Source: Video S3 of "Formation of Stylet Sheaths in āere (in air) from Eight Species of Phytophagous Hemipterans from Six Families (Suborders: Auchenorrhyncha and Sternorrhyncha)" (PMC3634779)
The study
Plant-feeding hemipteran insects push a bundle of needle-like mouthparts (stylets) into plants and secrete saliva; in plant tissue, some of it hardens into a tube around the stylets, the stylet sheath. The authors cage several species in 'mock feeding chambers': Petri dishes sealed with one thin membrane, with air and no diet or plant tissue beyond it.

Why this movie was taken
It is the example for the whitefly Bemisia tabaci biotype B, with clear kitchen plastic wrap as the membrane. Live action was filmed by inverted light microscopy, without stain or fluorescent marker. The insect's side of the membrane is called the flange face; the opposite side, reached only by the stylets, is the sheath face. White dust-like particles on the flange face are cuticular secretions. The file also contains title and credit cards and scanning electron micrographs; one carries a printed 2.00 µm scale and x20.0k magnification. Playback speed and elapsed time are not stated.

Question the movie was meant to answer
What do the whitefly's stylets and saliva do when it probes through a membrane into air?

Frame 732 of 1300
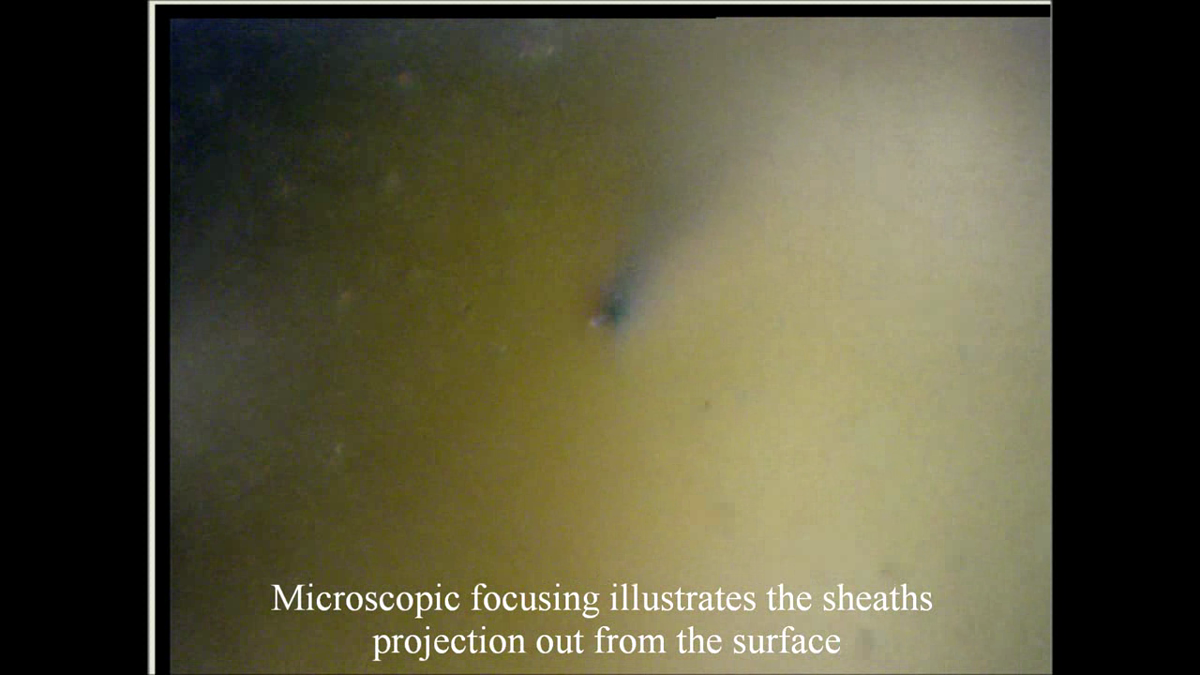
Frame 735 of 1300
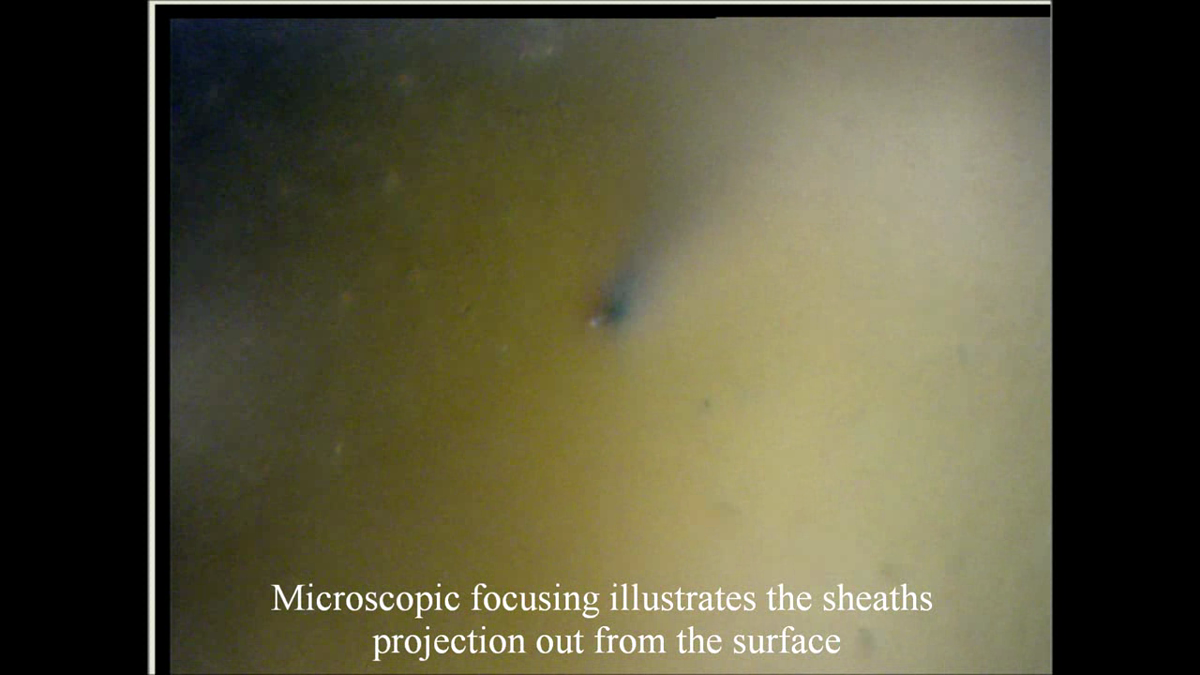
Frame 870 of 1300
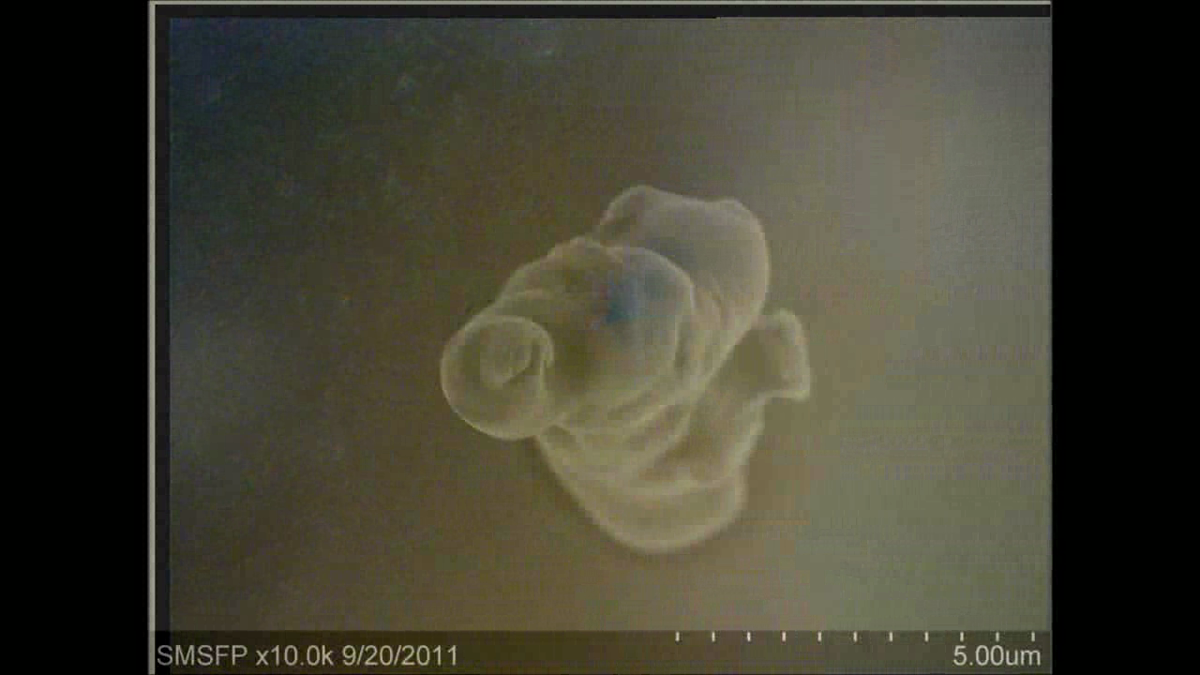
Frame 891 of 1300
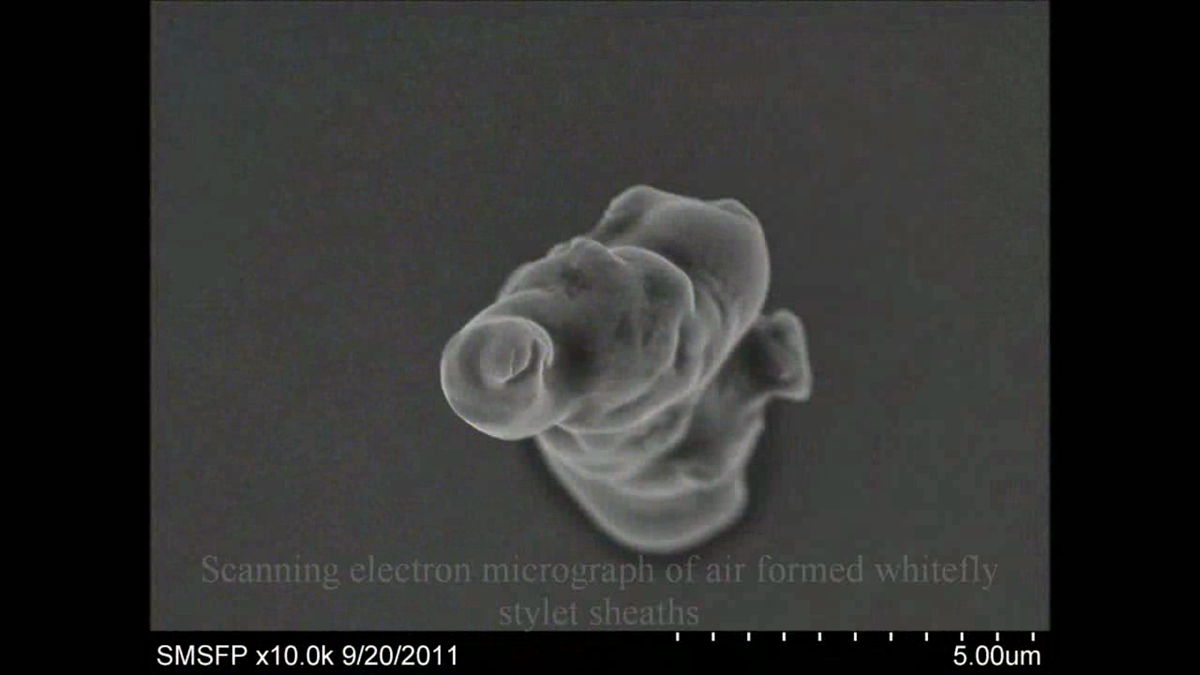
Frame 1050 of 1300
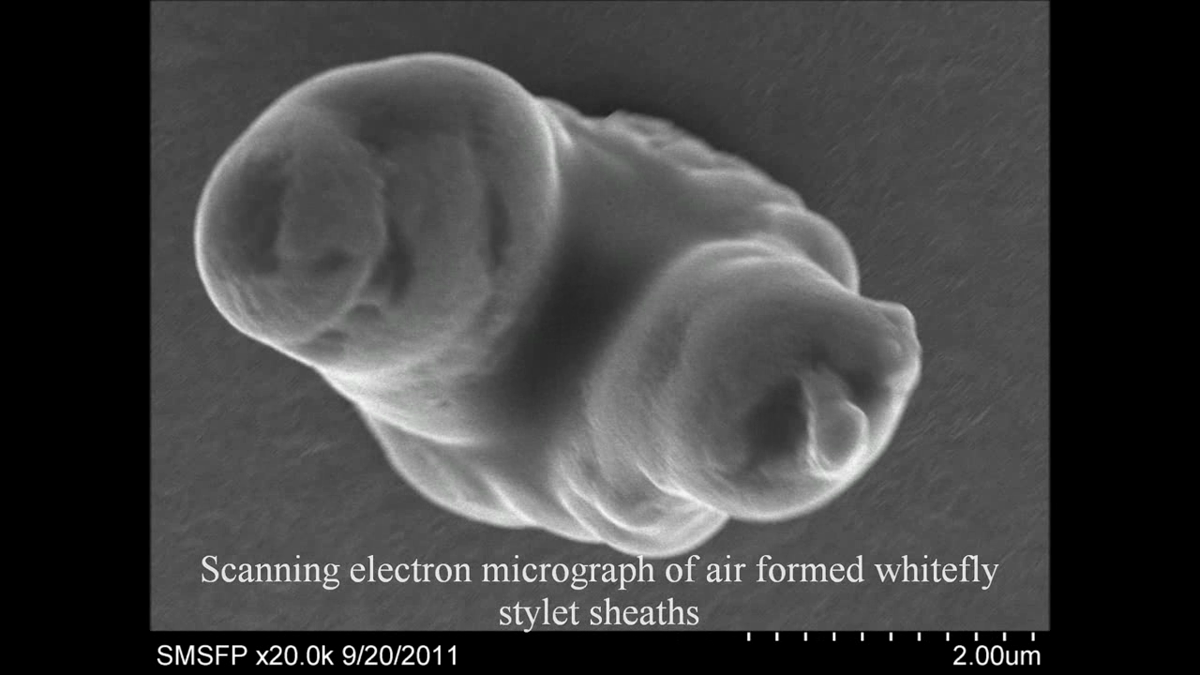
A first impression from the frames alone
Air sheath is a stack of separately edged folds that narrows to a small end bead. Frames: overlapping folds each keep their own margin and decrease in width from a broad base to a terminal bead of roughly 1.5 µm by the printed scale. The background does not explain this layering. Known work: aphid sheaths are described as built from successive beads. Inference: saliva is released in pulses that gel before the next can merge, with less saliva per pulse, or faster setting, toward the end. Drying or sputter-coating shrinkage could deepen or mimic the creases. Pulses were not seen.

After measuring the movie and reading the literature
Whitefly saliva tube is stacked, hardened droplets
The electron micrograph of a whitefly's saliva tube shows a stack of merged lobes ending in a small bead, which the source paper already describes as droplets hardened in sequence, and the small end bead is seen in only one of the four whitefly tubes shown.

What could not be tested comes first: no whitefly sheath is shown undried at useful detail, the live segment shows only a bright spot that follows focus, and no side view gives the volume of each droplet. Pulses, setting rate and saliva per pulse are therefore inferences.

A whitefly probing through film into air leaves a knob of hardened saliva a few micrometres across. The layering in the first micrograph is real. It is one specimen in one held still. Lines along its axis cross six to nine bright ridges, against none in background. The end bead measures 1.67 µm, and the lobe beside it roughly 2.3 µm.

The taper is weaker. The outline widens from the tip to 5.1 µm, but the same test rises just as steadily in the second whitefly micrograph, which has two blunt ends. A rounded knob seen obliquely always widens inward, and here the base also includes another lobe and a side nub. A fairer comparison is end bead against maximum width: 0.33 here, 0.87 there. By eye, neither sheath in Figure 4E,F ends in a small bead. So a small end bead occurs in one of four whitefly sheaths, too few to support a rule that saliva declines along a probe. Narrowing outward is also present in an aphid arm and weakly in two scale-insect arms, so it is not peculiar to this sheath.

Lobes are seen in four of four whitefly sheaths and in four of five other movies. Sequential droplets are the best account. Drying alone is unlikely for the main lobes, because psyllid and mealybug sheaths look lobed by light microscopy, but that crosses species. In psyllid sheaths inside a leaf the labelled bulges look weaker, so free space probably helps lobes to show. Fine creases may be drying.

The idea is in print. The source abstract describes 'sequentially stacked hardened bulbous droplets', and its whitefly paragraph cites this movie for bulbous secretions. Will and colleagues had assigned each aphid pearl to one pulse of saliva, linked hardening to oxygen and noted the taper; a 2016 review repeats the pulse reading. What remains is one small-tipped sheath among four, without a tested cause. Side views of many undried sheaths, with canals counted, would settle it.

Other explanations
1) Drying, vacuum or coating made the folds. For: unfixed, sputter-coated sheaths in vacuum; drying effects in aphid sheaths. Against, all in other species: lobes in glycerol-mounted DIC psyllid sheaths (Fig 2A-D; Fig 5A; Fig S1G-I), in light micrographs in S1 and S5, and labelled in psyllid sheaths inside leaf (Fig 6), where they look much weaker than in air. Main lobes 0.1; fine creases 0.5. 2) Apparent taper is projection plus overlapping lobes. For: oblique view and side nub; the width test rises equally in a blunt-ended sheath. Against: the end bead is smaller than its neighbour, 1.67 against about 2.3 µm. Explains much of the apparent taper: 0.6. 3) More than one canal or repeated thrusts pile up lobes. For: the paper reports occasional multiple canals in whitefly, citing Video S3. Against: no second opening is visible in this view. 0.3, compatible with droplets. 4) Continuous extrusion that buckles: a still cannot exclude it; 0.05.

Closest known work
PMC3462764 (Will et al. 2012; opened, passages read) is nearest for mechanism: each aphid pearl is one pulse, pearls clearly delimited, sheath 'tapers towards the tip', oxygen-dependent hardening. Differs: Megoura aphid, liquid diet, 52 µm sheath. PMC3634779 (source; text and figures read): same specimens, same stacked-droplet reading. PMC5156713 (2016 review; opened, passages read): pearl necklace 'suggests rhythmic pulses', citing both of the above. Left as new: only that 1 of 4 pictured whitefly air sheaths ends in a small bead, which carries no demonstrated mechanism.

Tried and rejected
Live S3 frames 466-835: no pulse can be counted. First silhouette of the second micrograph leaked into background and was replaced by a higher threshold; that result went against my earlier use of width profiles, since a blunt-ended sheath also scores rank correlation 0.99-1.0, and I no longer use the profile as evidence for or against real taper. Also against my earlier wording that taper is peculiar to this sheath: the S2 aphid arm widens from 46 to 294 px (its base runs into the main clump), and two S6 arms go from 50 to 82 px and from 64 to 76 px before merging with neighbours; the third S6 arm fell outside the mask and gave no data. The right-bead fit in the second micrograph (2.02 µm) follows a mixed edge and is not relied on. A check returned nothing and was rerun as a check.

